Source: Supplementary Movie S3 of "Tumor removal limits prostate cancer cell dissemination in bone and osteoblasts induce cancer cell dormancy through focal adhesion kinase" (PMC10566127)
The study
The authors ask how prostate cancer cells behave in the bone environment, growing human C4-2B prostate cancer cells alone or mixed with bone-related stromal cells, and testing drugs on them. One protein followed is focal adhesion kinase (FAK).

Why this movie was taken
It is the culture-alone condition, C4-2B/GFP-FAK cells without stromal cells in the regular medium of MC3T3-E1 mouse osteoblasts, for comparison with co-culture. The cells stably overexpress mouse FAK tagged with GFP; green shows where the tagged FAK is and how much there is. Single green fluorescence panel, with a printed clock from 0 to 3 days. The interval is probably 2 h, as stated for a related IncuCyte experiment. No scale bar is visible in the frames.

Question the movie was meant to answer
Where is GFP-FAK within the cells over three days, and do the cells' number, shape or green distribution change?

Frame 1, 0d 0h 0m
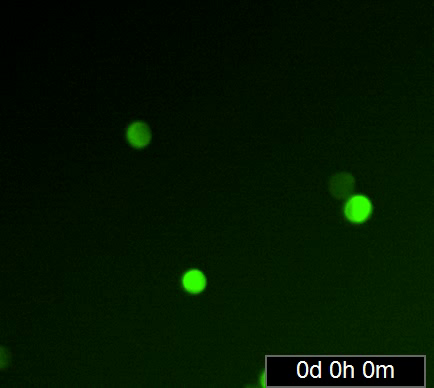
The C4-2B cells have not yet spread: four whole cells and parts of about three more at the edges are all compact and round, as expected of carcinoma cells recently detached and reseeded, with no lamellipodia or processes. FAK is a cytoplasmic tyrosine kinase. In adherent cells generally, integrins that bind matrix cluster and recruit FAK, through talin and paxillin, to focal adhesions, where it autophosphorylates at Tyr397, binds Src [PMC11298715], and drives adhesion turnover, spreading, migration and survival signalling.

Here GFP-FAK fills each cell body without peripheral spots or streaks, which fits a mostly cytosolic pool in cells with few mature adhesions. A rounded, thick cell imaged in widefield would blur small adhesions, however, and the brightest cells look saturated, so their absence is not proven. GFP also reports the amount and place of tagged FAK, not its activity.

The cells differ widely in signal; a very dim cell touches one of the brightest. Unequal transgene expression is the likely reason, though the dim cell may partly lie out of focus. Whether these two are sisters or chance neighbours cannot be told.

With no osteoblasts present, the movie tests what the cancer cells do by themselves in osteoblast medium: whether they attach, spread, divide and redistribute FAK.

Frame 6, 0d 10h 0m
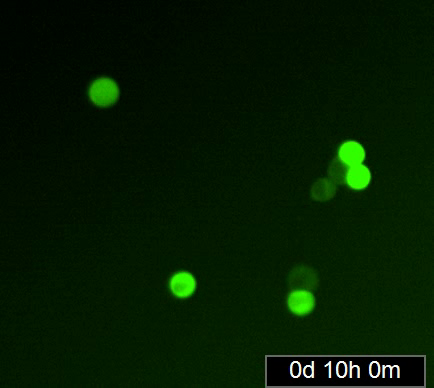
The C4-2B cells divide without spreading. Beside the right-hand pair, the dim cell has become two dim cells by 8 h. Its bright neighbour enlarges, then is replaced between 8 and 10 h by two touching, smaller and equally bright cells, as expected if sisters share their mother's GFP-FAK. Division is the likely reading for both, though the cells overlap at 6 h and a hidden cell cannot be excluded. Proliferation has therefore probably begun without osteoblasts.

In the first 2 h the cells shift by unequal amounts, from under half a diameter to about three, and a bright and a dim cell, probably those cut off by the lower edge at 0 h, come into view as a touching lower right pair. Rolling or drifting explains this better than crawling, because they have no processes; it suggests weak attachment. Afterwards they mostly hold position. One dim cell is briefly pointed at 8 h but rounds up again. Recent reseeding alone now explains their roundness less well; poor adhesion is more likely.

GFP-FAK still forms no peripheral plaques. Darker internal patches in several cells are probably nuclei or vacuoles excluding it.

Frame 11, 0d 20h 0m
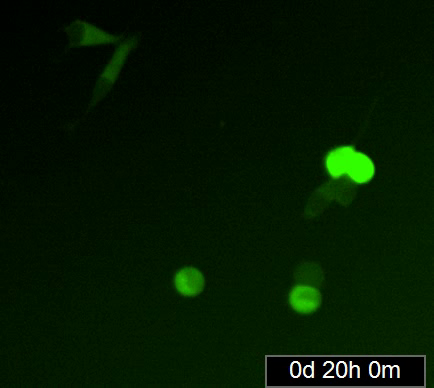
The C4-2B cells now show that they can attach and spread without osteoblasts, though only some do, which corrects my earlier suggestion of generally poor adhesion. The isolated upper-left cell becomes two smaller, similarly bright cells by 12 h, the clearest division so far. One daughter is spindle-shaped by 14 h and both have spread by 16 h. By 20 h they are elongated and touch only at their tips, so they have moved apart. The dim pair also lengthens, while the brightest pair turns oval and angular at 16–18 h but is compact again by 20 h.

Integrin adhesion and actin remodelling probably drive this spreading. GFP-FAK stays diffuse in the cytoplasm, with a dark, probably nuclear, zone in each upper daughter. No plaques appear even in these thinner cells, though resolution may hide them.

Sharing between daughters and thinning can explain the upper daughters' dimness. They cannot explain the lower left round cell, which neither divides nor spreads yet loses about a fifth of its total signal between 16 and 20 h. A dim neighbour holds steady, so the cell probably lowers its own GFP-FAK, for example by turnover.

The lower cells remain round and undivided. So far, spreading is seen mainly in probable daughters, but too few cells are present to link it to division or FAK level.

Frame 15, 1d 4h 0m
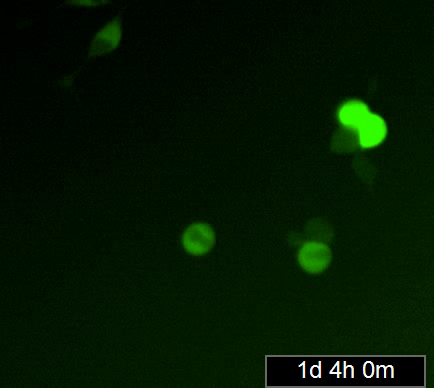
The spread C4-2B daughters keep remodelling their shape and contacts without osteoblasts, while the lower round cells stay unspread. The two upper sisters separate by 22 h, turn and change between spindle and multipointed forms, then touch again at 1d 2h. One now has a long, thin process with a faint swollen end, either a protrusion probing the substrate or an anchored trailing fibre. One sister leaves view at 1d 4h mostly because the whole field has shifted, not by migrating.

The lower left round cell is not idle: its diameter is about a third larger than at 0 h, so its volume, if it stays spherical, has roughly doubled. It therefore probably grows through its cycle without spreading. Its GFP-FAK total keeps falling until 1d 0h, then begins to recover.

The dim pair first shortens, then separates between 1d 2h and 1d 4h; one cell stays against the bright pair, which has turned, and the other is pointed. Weak adhesion to each other and actomyosin contraction probably allow this.

A small dim lobe appears beside the lower dim cell, perhaps a protrusion, a bleb or a daughter, so I count no clear new division. GFP-FAK remains cytoplasmic, outlining a dark, probably nuclear, zone, without visible plaques even where cells elongate; shape change therefore needs no obvious FAK relocation at this resolution.

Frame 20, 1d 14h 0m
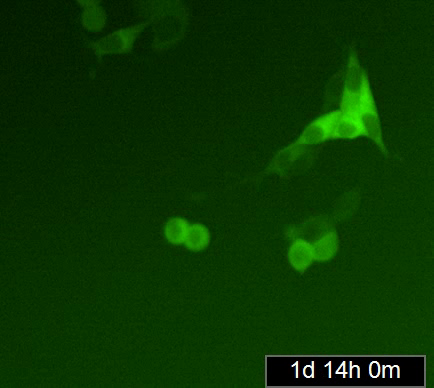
The C4-2B cells pass through a wave of probable divisions without osteoblasts. Between 1d 6h and 1d 8h the lower left cell and the brighter lower right one become touching pairs, the bright pair becomes about four cells, and two round cells appear where a spread sister had been, though cell and field movement leaves that last origin uncertain. Such synchrony suggests similar cell-cycle timing or a shared trigger such as a medium change; an unmarked recording gap is also possible.

The bright daughters spread at once, forming a fan of tapered, contacting cells by 1d 14h, probably through integrin adhesion and actin-driven protrusion. This strengthens the link between division and spreading, but the lower left pair stays round for 6 h and a lower right sister only begins to taper at 1d 14h, so division alone is not sufficient. A dim cell near the cluster elongates and possibly migrates toward the lower right pair.

GFP-FAK now clearly surrounds dark oval nuclei, still without resolved plaques. Thinning and sharing among daughters probably explain the lost saturation; the raised background by 1d 14h prevents comparing FAK amounts.

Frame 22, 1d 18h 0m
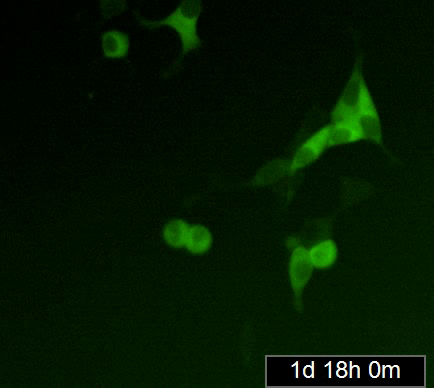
The C4-2B cells now mainly adjust adhesion and shape, with no clear new division. The lower right pair, which began to taper about 6–8 h after its probable birth, goes on spreading, and the sisters diverge. One tapers clearly by 16h and is a long-tailed teardrop by 18h; the other forms a point, then rounds up again. Its integrin adhesions probably failed to stabilise against actomyosin tension, though early mitotic rounding is possible. The lower left pair stays round, so delay varies between cells in the same medium.

The fan stays joined and lengthens into a chain, its dim end cell sending a thin process toward the lower left pair. In the upper group, one round cell moves away from its neighbour, while two spread cells overlap, then leave a multipointed form whose identity is uncertain. Dim cells by the lower right pair do not clearly close in, so migration toward it is doubtful.

GFP-FAK remains cytoplasmic around dark nuclei, without resolved plaques; the background drop rules out comparing amounts.

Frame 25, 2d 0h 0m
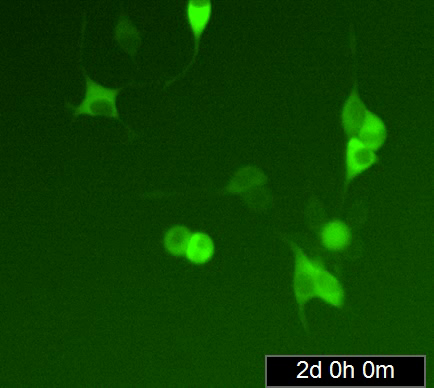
The C4-2B cells trade contacts for individual spreading, with no clear division. The upper round cell turns angular by 20h and star-shaped by 2d 0h, putting out several long thin processes: another late spreader, probably once its integrin adhesions held against cortical tension. Its multipointed neighbour does the reverse, narrowing into a teardrop with a thin tail. That thickening probably explains its brighter GFP-FAK.

The chain breaks. Its linking cell is triangular by 22h, held to the cluster by a narrow bridge, and is gone from there by 2d 0h, when a round cell sits above the lower right pair, now two tapered cells. Counts fit the link cell rounding up and moving, though mixed identities are possible. This cell's uniform signal, without a dark nucleus, could mean mitosis or defocus.

The dim cell's process extends past the lower left pair, so I no longer think it targets them; that pair remains round. GFP-FAK stays cytoplasmic, without resolved plaques, and raised background again prevents comparing amounts.

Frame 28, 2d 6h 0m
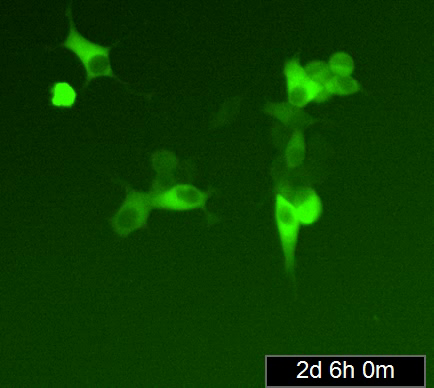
The C4-2B cells go through a second burst of division without osteoblasts. By 2d 2h the round cell above the lower right pair is two smaller, similarly bright cells, so its uniform GFP-FAK was probably mitotic: nuclear-envelope breakdown lets cytosolic protein fill the cell. In the three-cell cluster, four small round cells now sit beside the bright one, fitting division of its two neighbours. This comes about 18–20 h after the first wave, but only some of its daughters take part: the lower left and lower right pairs, born in the same wave, stay undivided. Cycle timing is therefore not shared by all cells, and lineages in the cluster are uncertain.

The newborn pair separates by 4h and spreads by 6h, one sister reaching the cluster. The lower left pair finally spreads too, one sister roughly 18–20 h after its probable birth and the other after 22–24 h, so its roundness was delay rather than inability, probably a slow balance of integrin adhesion against cortical tension.

A bright, lumpy round cell appears beside the star-shaped cell; it may be blebbing, dying or newly arrived. GFP-FAK remains cytoplasmic around interphase nuclei, without resolved plaques.

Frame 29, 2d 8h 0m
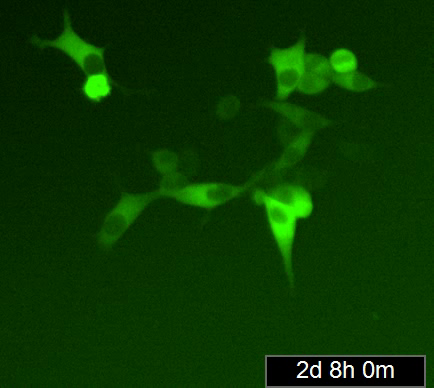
The C4-2B cells keep spreading and form new contacts without osteoblasts. The lower left sisters lengthen in opposite directions, joined by a narrow bridge; the right one's nucleus shifts toward its leading tip, which meets a long process from the newborn sister below the cluster. Integrin-based traction probably drives this, although overlap need not mean a stable junction.

The bright, lumpy cell moves more than its own diameter to touch the star-shaped cell, yet stays round. Loose drifting or pulling by a neighbour's process explains this better than crawling, and its ragged edge still suggests blebbing or dying.

In the cluster, the lower of the small round cells becomes a pointed spindle, while the brightest round one shows a bright band between darker zones. This looks like anaphase but is weak evidence for it: a lower right round cell showed similar banding for about a day before it divided, so cytoplasm lying between a nucleus and a vacuole would explain it as well. A dim cell nearby rounds up. FAK plaques remain unresolved.

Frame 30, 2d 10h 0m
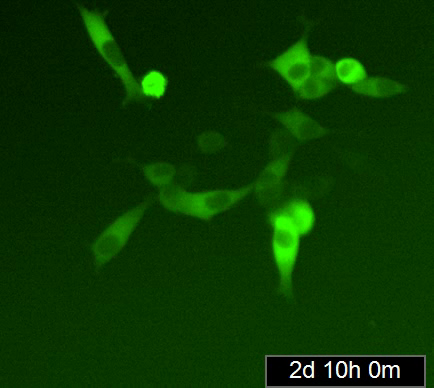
The C4-2B cells turn contact into traction in some places and release it in others. The newborn sister below the cluster keeps touching the lower right-hand member of the lower left pair while its body moves toward that contact and its process shortens, so the tip probably holds and actomyosin pulls the cell after it. The lower left sisters instead lose their visible bridge, and one retracts to a tapered tip, its nucleus at the far end.

The star-shaped cell becomes a spindle, withdrawing its long side process and extending a broad, forked foot. The bright, lumpy cell shifts about two diameters to lie beside this foot, still round. Being carried by its neighbour fits, as does loose drifting; blebbing or dying remains possible.

The banded round cell now has one dark nucleus and no obvious sister, so it is in interphase. No clear division occurs. GFP-FAK remains cytoplasmic around nuclei, with no resolved plaques even in the forked foot.

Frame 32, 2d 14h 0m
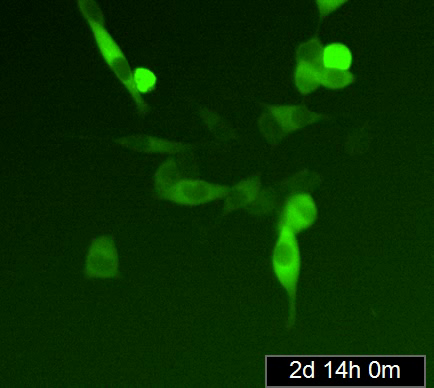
The C4-2B cells keep migrating and swapping contacts, with no clear division. The cluster's round cell, which had a dark nucleus at 2d 10h, brightens past saturation by 12h and is still round at 14h. Its nucleus can therefore no longer be judged: mitotic rounding would look like this, but so would a thicker cell, and no daughters have appeared after at least 2 h.

The pointed cell on the cluster's other side stretches away by 12h and by 14h joins the cluster only by a thin thread, as if its outer end pulls while a rear attachment lingers. The newborn sister goes on shortening toward its contact with the lower left pair, supporting traction. The dim teardrop detaches from that pair as a spindle, while the other member of the pair contracts to a blunt wedge.

The upper spindle narrows its forked foot, and the bright, lumpy cell follows its nucleus down, then back up, which favours carriage over drifting. A second, dim cell now overlaps its upper end. GFP-FAK remains cytoplasmic, without resolved plaques.

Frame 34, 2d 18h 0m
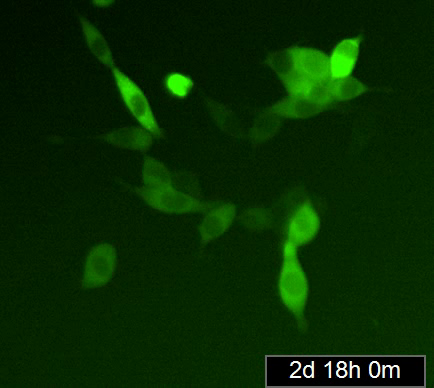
The C4-2B cells gather into a compact group without osteoblasts, and no division is evident. The pointed cell held to the cluster by a thread is probably the rounded cell back in it by 16h. Its outer end probably released while the thread held and actomyosin recoiled, so the rear attachment outlasted the front. The two-cell group below also closes in, possibly by crawling or being pulled.

The saturated round cell becomes a wedge, then by 18h an elongated cell with a dark nucleus and pointed tip. No equally bright sister appears, so it had not divided; thickness and saturation probably hid its nucleus.

The upper spindle slides down, leaving the dim cell attached tip to tip and reaching the dim teardrop, now spindle-shaped. The lumpy round cell is left more than a diameter away, so carriage cannot explain all its movement. The lone lower left cell extends a tail by 16h and largely retracts it. GFP-FAK stays mainly cytoplasmic; plaques remain unresolved.

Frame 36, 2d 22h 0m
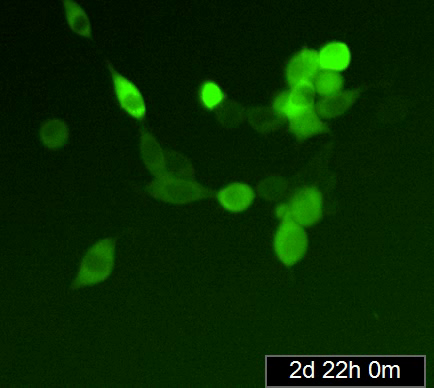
The C4-2B cells now contract and round up in several places at once. The cluster, a flat sheet until 20h, resolves by 22h into mostly separate, rounded cells. The dim cell that the upper spindle had reached probably lets go and moves more than its own length along its process by 20h, then rounds up on its own by 22h. The newborn sister touching the lower left pair and the lower two-cell group also shorten and round. Disassembling adhesions and rising cortical actomyosin tension probably drive this. In other epithelial-derived cells adhesion complexes shrink in G2 and disassemble several hours before mitosis [PMC6122981], so about 20 h after the second burst it could be early mitotic rounding. However, several cells keep faint dark nuclei and no division is clear, so a shared disturbance or simple retraction remains possible. Crowding prevents a reliable cluster count.

Rounding is not universal: the lone lower left cell becomes a two-pointed spindle. The lumpy cell meets a dim cell by 20h as that cell's process, which had pointed at it, shortens; the dim cell's body barely moves, supporting pulling by a neighbour.

Thickening probably explains brighter GFP-FAK in the rounded sister. FAK stays diffuse, without resolved plaques.

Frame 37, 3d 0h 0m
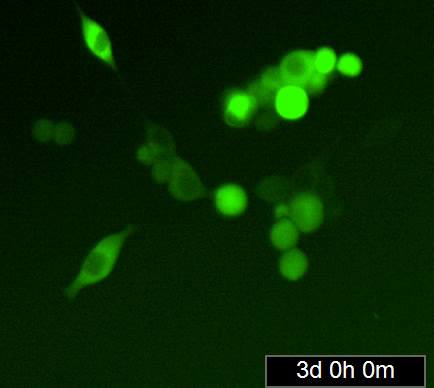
The C4-2B cells enter a third burst of division, so much of the rounding at 2d 22h was probably premitotic rather than simple retraction. The lone round dim cell, the lower cell of the two-cell group and the brightest cluster cell each become two smaller, similarly bright round cells. In the chain, the dim cell that lay under the spindle's tip probably divides too, though a neighbour overlaps it. The burst comes about 22 h after the second one, but the lower cell of the two-cell group was probably born at 1d 6–8h and so took about 40 h. Its sister and the lone lower left cell, of similar age, have not divided. Cycle lengths therefore differ widely, and the bursts need not mean one shared cycle time.

The sister touching the lower left pair and a bright cluster cell are now round and uniform. GFP-FAK filling the cell after nuclear-envelope breakdown would explain this, but thickness and saturation could too.

The lone lower left cell instead lengthens around a dark nucleus. The bright upper spindle withdraws upward, trailing a thin process toward the chain, while its dim partner leaves view. The lumpy cell reaches the cluster, overlapping a ring-like vesicle or bleb, so dying remains possible. Over three days, cells multiply and alternate between round and spread forms, while GFP-FAK stays mainly cytoplasmic, without resolved plaques.

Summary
C4-2B cells cycle between weakly attached, round states and spread, motile ones while dividing without osteoblasts. At 0 h all were round. Probable divisions began by 8–12 h, and the upper daughters had spread by 16 h. The lower left cell stayed round for over a day, yet grew about a third in diameter before dividing. Further bursts of probable division came at 1d 6–8h, around 2d 0–2h and by 3d 0h, the last after widespread rounding at 2d 22h. Between bursts, cells extended processes, joined and left neighbours, and shortened toward contacts (2d 10–14h). The lower left sisters stayed round for roughly 18–24 h before spreading.

The likely mechanism is known from other adherent cells: integrins anchor to matrix, actin pushes protrusions out, actomyosin pulls the body, and adhesions disassemble before mitosis [PMC6122981]. FAK helps turn those adhesions over, but this movie shows neither integrins nor FAK activity. GFP-FAK stayed mainly cytoplasmic, surrounding dark, probably nuclear, zones in interphase and filling some rounded cells.

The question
Partly answered. GFP-FAK is diffuse and cytoplasmic throughout, and the spread cells at 2d 6h and 2d 14h show it surrounding dark nuclei. No plaques are resolved, though widefield blur may hide them. Cell number clearly rises, from four whole cells and about three at the edges at 0d 0h to roughly two dozen at 3d 0h; field shift and overlap prevent an exact count. Shape changes from uniformly round (0d 0h) to mixed round, spindle and multipointed forms, and many cells round up again by 3d 0h. Changes in GFP-FAK amount mostly cannot be judged because of saturation, cell thickness and varying background. One exception is the undivided lower left cell, whose total signal fell by about a third between 16 h and 1d 0h and largely recovered by 1d 6h. The co-culture movie follows mainly one saturated clump, so it does not by itself allow a fair comparison of GFP-FAK amount or spreading.

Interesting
1. Probable divisions cluster at intervals of about 18–24 h, but cells probably born together at 1d 6–8h divided after about 18–20 h, after about 40 h, or not at all. Variable cycles gated by a repeated external trigger could give this, as could chance among few cells or a recording gap. The co-culture clump also changes from round to spread at 1d 8–10h, and a similar background surge occurs in both movies near 1d 14–16h, so something shared between wells is possible. Moderately sure of the bursts, unsure of the cause. Track many fields with a FUCCI reporter and a nuclear marker, logging medium changes.

2. Sisters and neighbours in one medium spread after very different delays, from under 6 h to over 20 h, without obvious dependence on GFP-FAK brightness. Adhesion strength or cortical tension may vary between cells. Fairly sure of the delays, not the mechanism. Compare matrix coatings, low-dose myosin inhibition and FAK inhibition, imaging paxillin by TIRF.

3. The bright, lumpy round cell moved repeatedly without spreading, often beside a neighbour (2d 6h–3d 0h). Neighbours may pull or carry a weakly attached, possibly dying cell. Low confidence, because it also moved when apart from neighbours. Add phase contrast, an annexin V or caspase reporter, and shorter intervals.

